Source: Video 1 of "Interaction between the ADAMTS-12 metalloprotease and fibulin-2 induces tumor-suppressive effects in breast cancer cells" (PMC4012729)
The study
The authors ask what the secreted metalloprotease ADAMTS-12 and the extracellular matrix protein fibulin-2, alone or together, do to the behaviour of human breast cancer cell lines, including migration on different matrix proteins.

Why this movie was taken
It is the empty-vector control in a migration assay (Radius 24-well kit). The label reads "MCF-7_control_UNCOATED": poorly invasive MCF-7 cells transfected with empty vector, in a well without matrix coating. Other movies show cells producing fibulin-2, ADAMTS-12 or both, and coated wells. Single-panel, greyscale transmitted-light time-lapse with no fluorescent marker. A rounded cell-free area is surrounded by cells; a few cells lie inside it at the start. A horizontal brightness seam crosses the lower part, probably from image tiling (not explained). The paper measures covered area at 24 h for MCF-7; frame interval, exact movie duration and scale are not given.

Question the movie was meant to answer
How much, if at all, do control MCF-7 cells cover the open area on an uncoated surface over time, and how do they move?

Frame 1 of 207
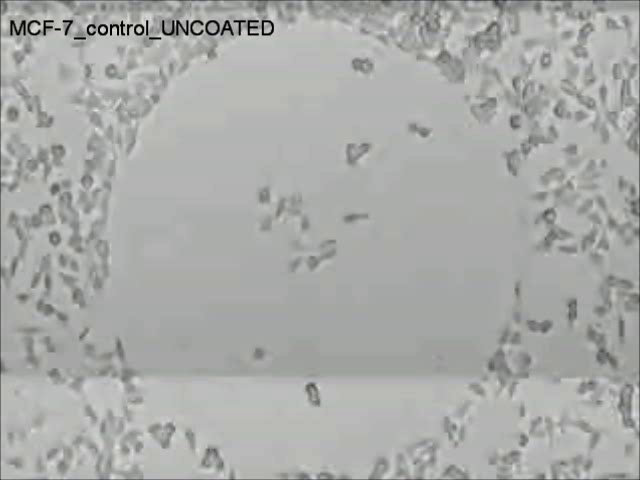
These are MCF-7 cells, a luminal breast cancer line known from other work to keep E-cadherin junctions, grow as epithelial islands and migrate poorly. In a Radius well, a gel spot normally keeps cells off a circular patch and is dissolved before recording, so the cells meet free surface without being wounded. To enter it, a cell must extend lamellipodia by actin polymerisation, grip through integrins and pull its rear forward, while its junctions tend to hold it to its neighbours. With no applied coating, grip probably depends on adsorbed serum proteins and matrix the cells secrete. The empty vector sets the baseline against which added fibulin-2 or ADAMTS-12 can be judged.

At this moment the cells are attached but have not invaded: the boundary is still a smooth arc, and on the left the border cells lie in a compact band, some elongated along the edge rather than into the space. The surrounding population is not a sealed monolayer; spread and spindle-shaped cells mix with rounded ones, which may be weakly attached or dividing, and bare gaps remain between them. Edge cells therefore have little crowding behind them. The few singles and small clusters already inside could add cover by spreading or dividing, so later filling need not all be migration from the rim.

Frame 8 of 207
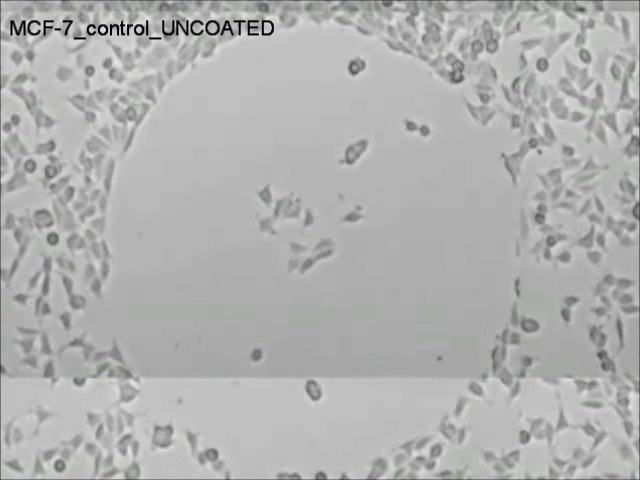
The cells are settling and spreading rather than migrating: in the surrounding population many bodies become flatter and more angular, with pointed corners where they probably build actin-rich protrusions and integrin adhesions. Some of that crispness comes from sharper focus after the first frames, so only the shape changes count.

Small groups also pull together. The notched cluster in the upper part of the open area closes into a compact oval, and a loose pair outside the right rim draws into one rounded body. This fits E-cadherin contacts and cortical tension winning over grip on the substrate, though weak adhesion alone could do the same. The central cells barely shift, and one rounded member flattens among them.

The rim hardly advances. On the left, some border cells lie along the edge instead of pointing inward, perhaps guided by leftover gel or a changed surface at the old spot's border, or simply not yet motile. The thin upright bodies on the middle of the right rim should not be read this way: a vertical join between image tiles runs exactly there and slices the cells.

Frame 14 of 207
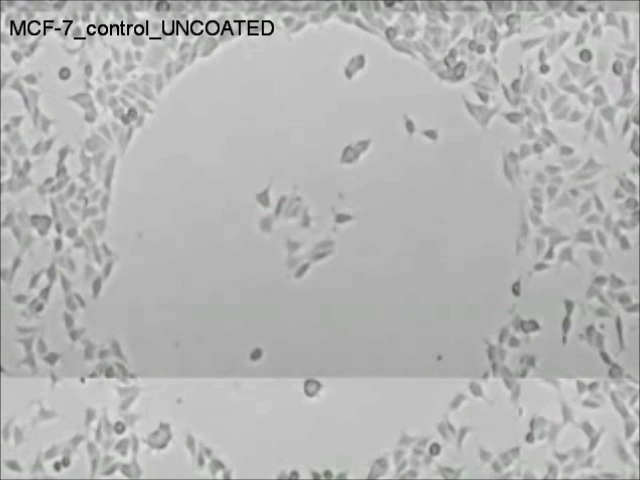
The cells are gaining grip and already dividing, but this activity is not yet carrying the border into the space. Behind the left rim, a round cell splits into a touching pair whose daughters stretch out within a few frames, and another at the upper-left rim has become a pair by now. In mitosis a cell gives up much of its hold, and the daughters must rebuild it. In the upper right of the open area, two small rounded cells that had been touching from the start move apart and become angular; they may be daughters of an earlier division, though two settling neighbours would look similar. The compact groups above the centre also lengthen and flatten, so the earlier drawing together did not lead to lasting rounding.

Behind the right rim, a stacked rounded pair flattens among its neighbours, and a tight clump farther out stretches into spindle-shaped cells. Serum proteins or secreted matrix therefore probably give enough hold for spreading without an applied coating.

Protrusion does not become travel: one right-hand border cell loses its inward point and narrows, while an isolated central cell extends, then shortens with little displacement. That cell has no neighbours restraining it, so junctions alone cannot explain the poor movement.

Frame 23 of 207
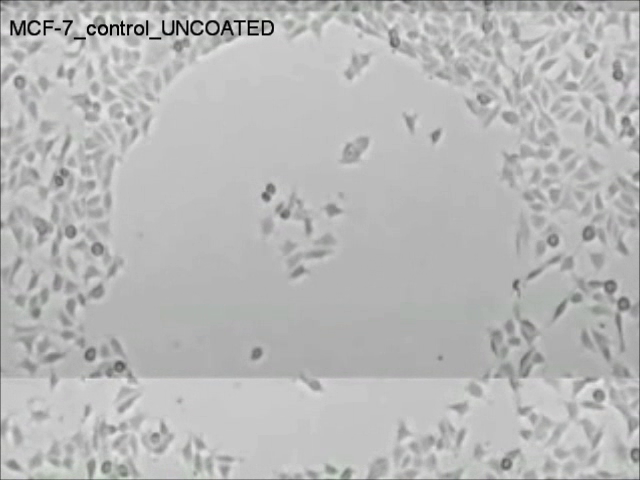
The cells are now clearly proliferating, including inside the open area. In the central group, two spread cells round up, stay round for several frames, and each becomes a touching pair, the lower one first. This is mitosis: the cell releases much of its grip, actomyosin tension stiffens the cortex, and cytokinesis splits it. It shows that cells in the space can add cover without arriving from the rim.

Rounding alone does not prove division. Outside the right rim, the lower cell of a stretched pair rounds, then draws out again as a spindle without splitting, probably a lapse and recovery of adhesion. The round cell in the lower part of the space flattens into a spindle too, so late attachment continues.

Behind the upper-right rim, cells spread into a more even sheet. Yet the border barely advances, apart from small inward bulges on the left, so spreading there is mostly filling gaps outside.

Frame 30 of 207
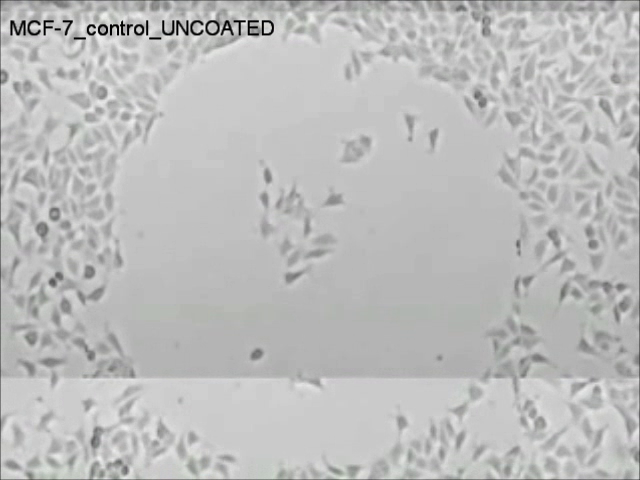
The cells keep dividing, and new daughters regain grip quickly. In the central group, the upper daughter pair separates and both cells become pointed spindles, while the lower pair flattens back into the cluster. With cortical tension relaxing after mitosis, their integrin adhesions are probably rebuilding, and this short push apart accounts for much of the movement inside the space.

Behind the left rim, two round cells pinch in turn into pairs whose daughters spread within a few frames. Another there, and one at the upper-right rim, have become touching pairs by now. Division thus supplies cells to both the border and the interior.

The first real joining occurs at the top: border cells extend inward and meet the small island just inside, now continuous with the rim, perhaps through E-cadherin contacts. Elsewhere the border gains little. The compact oval island becomes broader and more angular, showing that its earlier cohesion did not prevent spreading, but it stays in place.

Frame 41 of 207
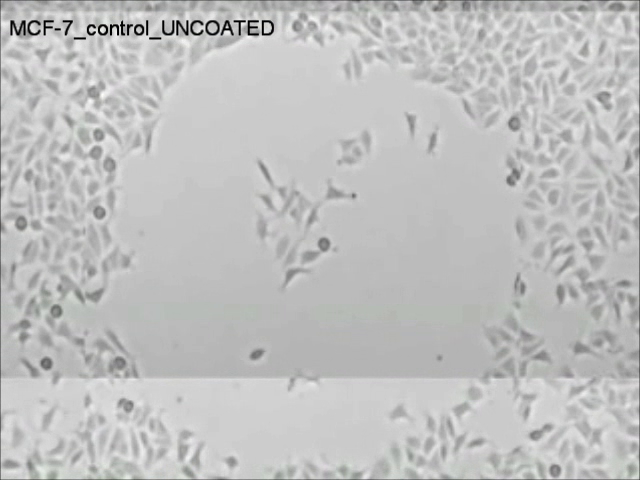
The cells keep dividing one after another, as expected of ongoing, unsynchronised proliferation. Behind the left rim, two round cells split almost together and their daughters soon flatten, then another near the edge divides, and others farther down follow. Fresh cells are rounding there as earlier daughters spread. A right-rim cell rounds and is now a touching pair, and a central cell has rounded, probably entering mitosis.

Between divisions, grip now outweighs cohesion in the interior. The oval island opens up, its cells drawing apart into angular and elongated shapes with a gap between them. The central cells lengthen into spindles, some touching end to end, probably as adhesions and actin-rich protrusions pull on loosened contacts. They reach farther without moving away as a group.

At the left rim, a border cell broadens and pushes inward while still touching its neighbours. This advance is local: most of the border has barely moved, so many of the new cells are filling gaps behind it.

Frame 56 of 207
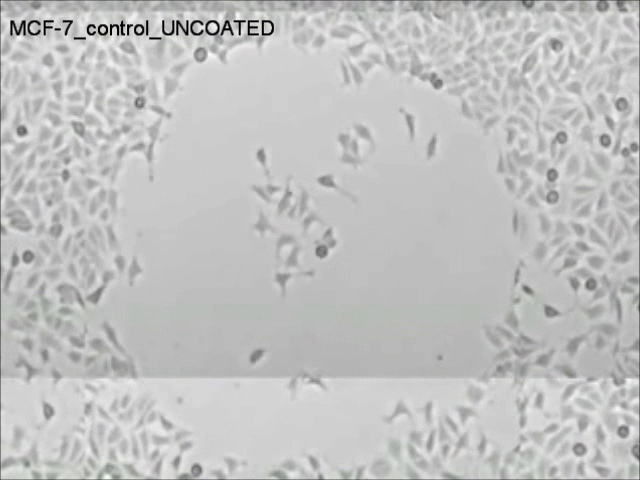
The MCF-7 cells keep multiplying at the border, but this still moves it little. Behind the left rim, several round cells split in turn, including one right at the edge; their daughters flatten back into the sheet, which looks denser. Division therefore does not by itself push the border forward, probably because neighbouring gaps absorb the new cells.

Active reaching adds a little. At the upper left, a border cell draws a long point downward, more along the edge than into the space, and its base stays attached. Lower on that rim, the cell that had pushed inward now seems almost separate from its neighbours, so contacts there may be loosening, but it has gone only a short way.

The central round cell divides and its daughters spread; a neighbour then rounds, probably for mitosis. Above them, a cell shifts slightly, leaving a long, thin process behind. This suggests a rear that releases slowly, so grip may limit travel as much as cohesion does.

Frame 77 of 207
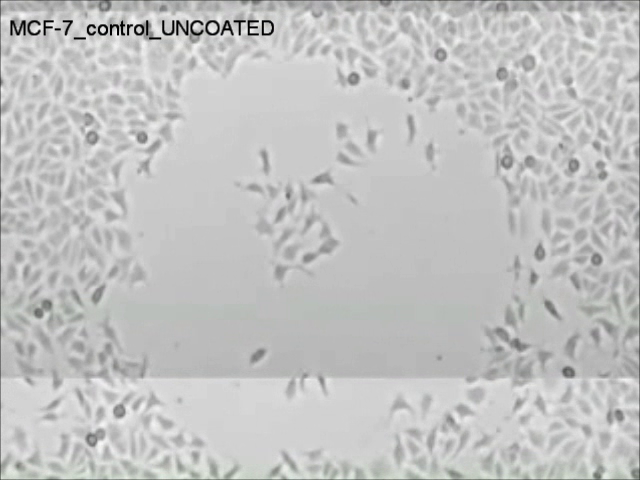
The MCF-7 sheet keeps moving in as a connected front, slowly and unevenly. Along the top, upper-left and left rims the border gains about one rounded-cell diameter while its cells stay in contact, and the left-rim cell that seemed to be breaking away is now being caught up by its neighbours, which weakens my suggestion of loosening contacts there.

Division continues to supply cells. Behind the right rim, two stacked round cells each split and their daughters flatten quickly, then several more cells round nearby. The sheet is now denser, so crowding may be starting to help the front, though lamellipodia could do the same. The right border gains much less, although cells divide close behind it, so crowding alone may not be enough. Along its middle, however, a join between image tiles cuts the edge cells, so their narrow shapes and apparent standstill are unreliable.

In the interior, two central cells divide in turn and the daughters pack into the group. The oval island spreads into separate cells, one shifting toward the right rim. The cell with the long process stays put, its process still extended, consistent with persistent anchorage.

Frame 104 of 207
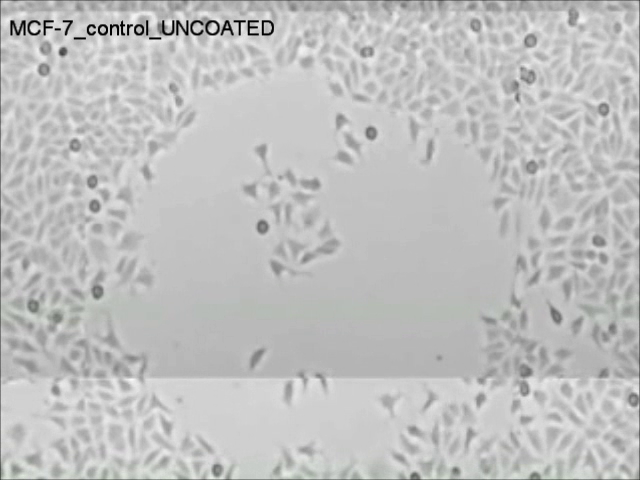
The top and upper-left rims are now advancing as a joined epithelial front. Their uneven edge becomes a smoother arc as cells fill its recesses, and at the upper right the sheet reaches a formerly separate cell. Border cells stay in contact as they advance, so cohesion and slow movement go together here; whether their junctions are intact cannot be seen. Crowding from behind and active crawling could both contribute.

The lower right rim shows what division alone achieves. Several cells round almost together, split, and flatten within a few frames into a dense fan. One edge cell there then points inward, but the group gains little ground, and a gap behind it persists.

In the interior, the long-tailed cell rounds up, loses its process and divides; its daughters settle against the central group. Its anchorage was therefore reversible, probably because mitosis dismantled most adhesions, though this brought little travel. Two more interior cells have rounded, probably for mitosis. The island remains separate from the sheet.

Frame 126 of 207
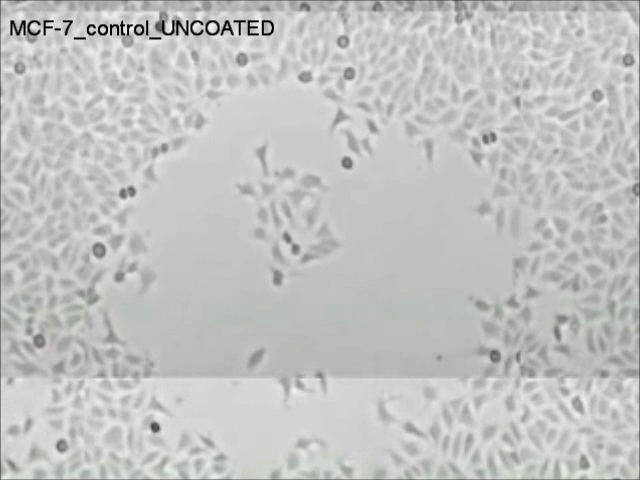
The MCF-7 front keeps closing in as a sheet, but its own edge cells now pause to divide. On the left rim, a broad border cell narrows and points along the edge, then withdraws and rounds; it and two other edge cells are touching pairs by now. Mitosis probably dismantles their adhesions and halts protrusion, so proliferation adds cells while briefly interrupting crawling. That rim gains little, whereas the top advances further with its cells in contact.

In the upper right, the round cell beside the island divides, and its daughters spread into the space between island and sheet. With border cells reaching down, the gap is nearly bridged, so division here helps join the two; whether junctions have formed is unclear.

The central group also grows by division: one cell splits and its daughters spread, then another becomes a pair. At its lower end, a spindle retracts its long process and compacts, perhaps before mitosis. The lower lone cell stays put, again showing that freedom from neighbours does not ensure travel.

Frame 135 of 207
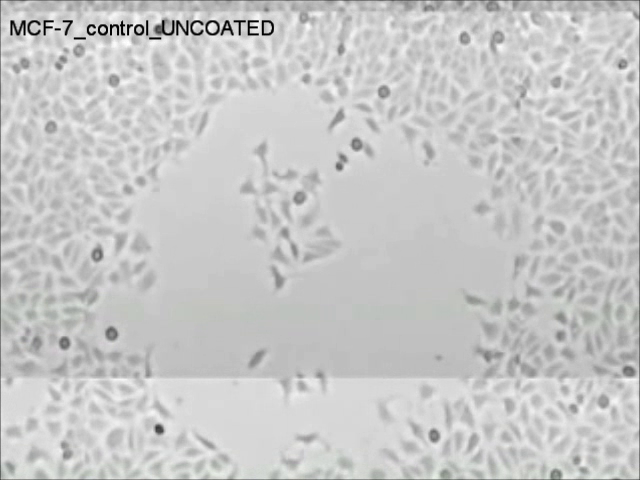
The MCF-7 cells spend this interval mainly dividing, and the front hardly advances. Daughter pairs at the left rim part and flatten within a few frames, and a cell at the top rim rounds, splits and starts to respread without moving the edge. Lower on the left rim, a long pointed border cell withdraws and rounds, probably entering mitosis, so the front briefly loses a protruding cell.

The bridge between island and sheet has stalled. One round cell there stays round for most of the interval before becoming a pair, a second has rounded, and a nearby border cell narrows. Cells in mitosis probably hold too weakly to pull the gap closed, though they add cells that could fill it later.

In the central group, the latest daughters stretch into spindles and another cell rounds. The compacted cell at its lower end spreads again without dividing, so my suggestion of approaching mitosis was wrong; it probably just lost and regained adhesion.

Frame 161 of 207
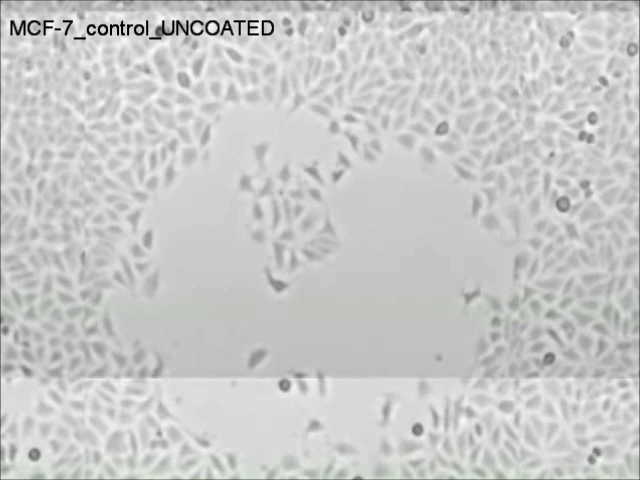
The bridge that had stalled is now re-forming, as dividing cells regain grip. The second round cell beside the island splits and its daughters spread; the narrowed border cell then rounds, becomes a pair, and its daughters spread too. Together they form a nearly continuous string from the top sheet toward the central group, so the earlier delay was probably mitotic and temporary. Whether junctions have formed is unclear.

The top rim makes one of its clearest gains, moving in by about two rounded-cell diameters as a joined front, and the upper left by about one. Cells divide and pack behind both, consistent with crowding and crawling acting together. Lower on the left, two neighbouring edge cells round almost together and split, and their daughters flatten close to where the parents stood, so that stretch gains little.

The central group also becomes denser when its round cell divides, adding cells without migrating as a unit. In the lower space the lone cell stays put, while a cell of the small group beside it has now rounded, probably for mitosis. Slightly more than half of the starting open area remains, so these control cells combine steady proliferation with slow, cohesive movement.

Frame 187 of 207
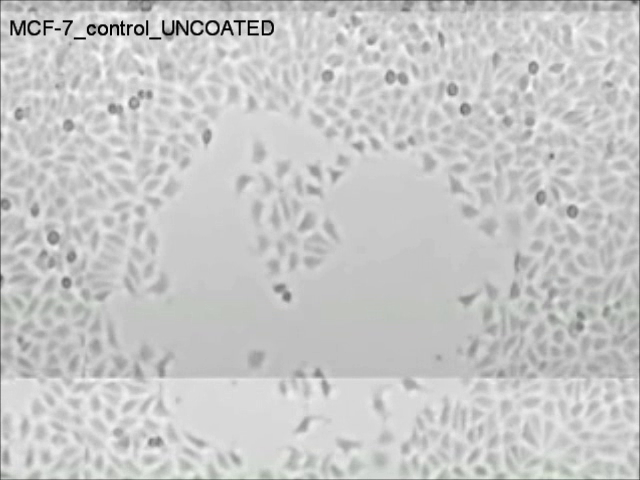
The MCF-7 sheet keeps dividing at least as fast as before, while its edge gains modestly along most of the border, about half to one rounded-cell diameter. Behind the upper-right rim, a run of cells rounds up, many become pairs, and daughters spread as others round. An edge cell there also rounds, splits and starts to respread. Neighbouring border cells broaden and advance slightly inward, becoming angular, probably through actin-driven protrusion. Lower on that rim, an edge cell stretches inward without travelling, so protrusion there still is not converted into movement.

In the central group, one cell divides and its daughters flatten within a few frames. The cell at its lower tip, which had earlier compacted and respread without splitting, now rounds for several frames and becomes a pair, so that episode only preceded its division.

The small group in the lower space also grows: two of its cells round, split and respread side by side. The lone cell about three cell diameters away flattens further in place without dividing. Small interior groups can therefore multiply far from the sheet, though one silent neighbour proves little.

The bridge to the sheet persists as its cells spread, suggesting stable contact, though junctions cannot be confirmed.

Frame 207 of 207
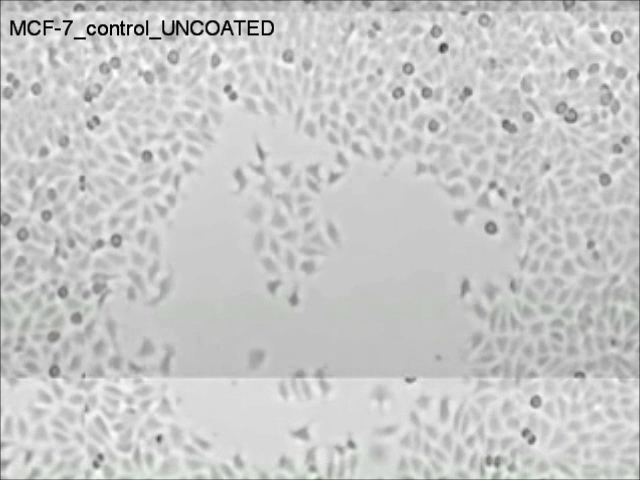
The MCF-7 cells end the movie dividing even more visibly than before, while the front keeps closing in slowly. Strongly rounded cells roughly double in number over this interval, and several followed to completion split and flatten, so a rise in mitosis is likely, although crowding or weakened grip could keep others round. On the upper-left rim, two edge cells round and split one after the other, and their daughters rejoin the border. An upper-right edge cell does the same.

Despite these pauses at individual edge cells, the top and upper-left rims move in by a little under one rounded-cell diameter, and the upper right by more. The uncovered area falls from about 48% to 44% of its starting size, so mitosis at the edge interrupts single cells without stopping the sheet.

The central group gains cells as two members divide in turn, and the pair at its lower tip separates and regains grip. The bridge to the sheet holds. On the lower right, the inward-stretched cell shortens and compacts, so its protrusion never became travel.

Somewhat less than half of the space is still open. On uncoated surface, these control cells add cover through local division and slow, connected advance; isolated cells travel little, so cohesion alone cannot explain the limited movement.

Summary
MCF-7 cells hold together as an epithelial sheet and cover space by gripping and spreading, dividing, and pushing a joined edge slowly forward. Timing is by frame, since the interval is not given; about every third frame repeats the one before, leaving roughly 140 distinct images. From frames 1 to 14 the cells mostly flattened and gained grip, and the border stayed a smooth arc. Divisions were already clear behind the left rim by frame 14 and inside the open area by frame 23. They then continued unsynchronised: cells rounded, split, and the daughters regained grip within a few frames. The top and upper-left edges had begun to move in by frame 56 and kept doing so to the end with cells still touching. The lower border was looser, with a few cells standing apart from it. The central group grew mainly by division. Between frames 104 and 161 daughters and border cells formed a nearly continuous string joining it to the top sheet, which still held at frame 207. Edge cells often paused to divide, which halted their own protrusion but not the sheet. Crowding and active crawling probably both drove the front, but the movie cannot separate them.

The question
The movie answers partly. Control MCF-7 cells cover somewhat more than half of the uncoated area: the open part is about 80% of its starting size at frame 56, 67% at frame 104, 52% at frame 161 and 44% at frame 207. The pace is fairly steady, somewhat faster before frame 77, when cells were also still flattening. The top rim moves in by roughly eight rounded-cell diameters, the upper left by five and the left by about four. Seeded cells inside add cover by dividing and spreading, so covered area is not pure migration. Isolated cells travel little. Without a time scale, 24 h coverage cannot be read, and this control alone shows nothing about fibulin-2 or ADAMTS-12.

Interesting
1. Strongly rounded cells roughly double between frames 187 and 207. This could mean a rise in mitosis, or slower mitotic exit or weakened grip at high density. I am fairly sure of the increase, less of the cause, since only some were followed through division. Phospho-histone H3 staining and timing of each rounding would separate these.

2. The isolated cell in the lower open area stays in place and undivided from frame 1 to frame 207, its footprint roughly doubling as it flattens. The central group divides repeatedly, and a small group only about three cell diameters from the lone cell has two cells divide between frames 161 and 176. Direct contact might favour proliferation; factors spreading through the medium are a weaker explanation at so short a distance. One cell is thin evidence, as it may be damaged or arrested. Tracking many single cells and groups, with E-cadherin blocking, would test this.

3. The middle of the right rim seems to stand still until late, with thin cells lying along it, while the top and the upper part of the right rim advance. A vertical join between image tiles runs exactly along that stretch and slices cells, so the thin shapes are probably artefacts and the standstill may be partly one. Residual gel, altered adsorbed matrix or the gaps behind that rim could also hold it back. Untiled imaging, with staining for matrix and gel, would decide.

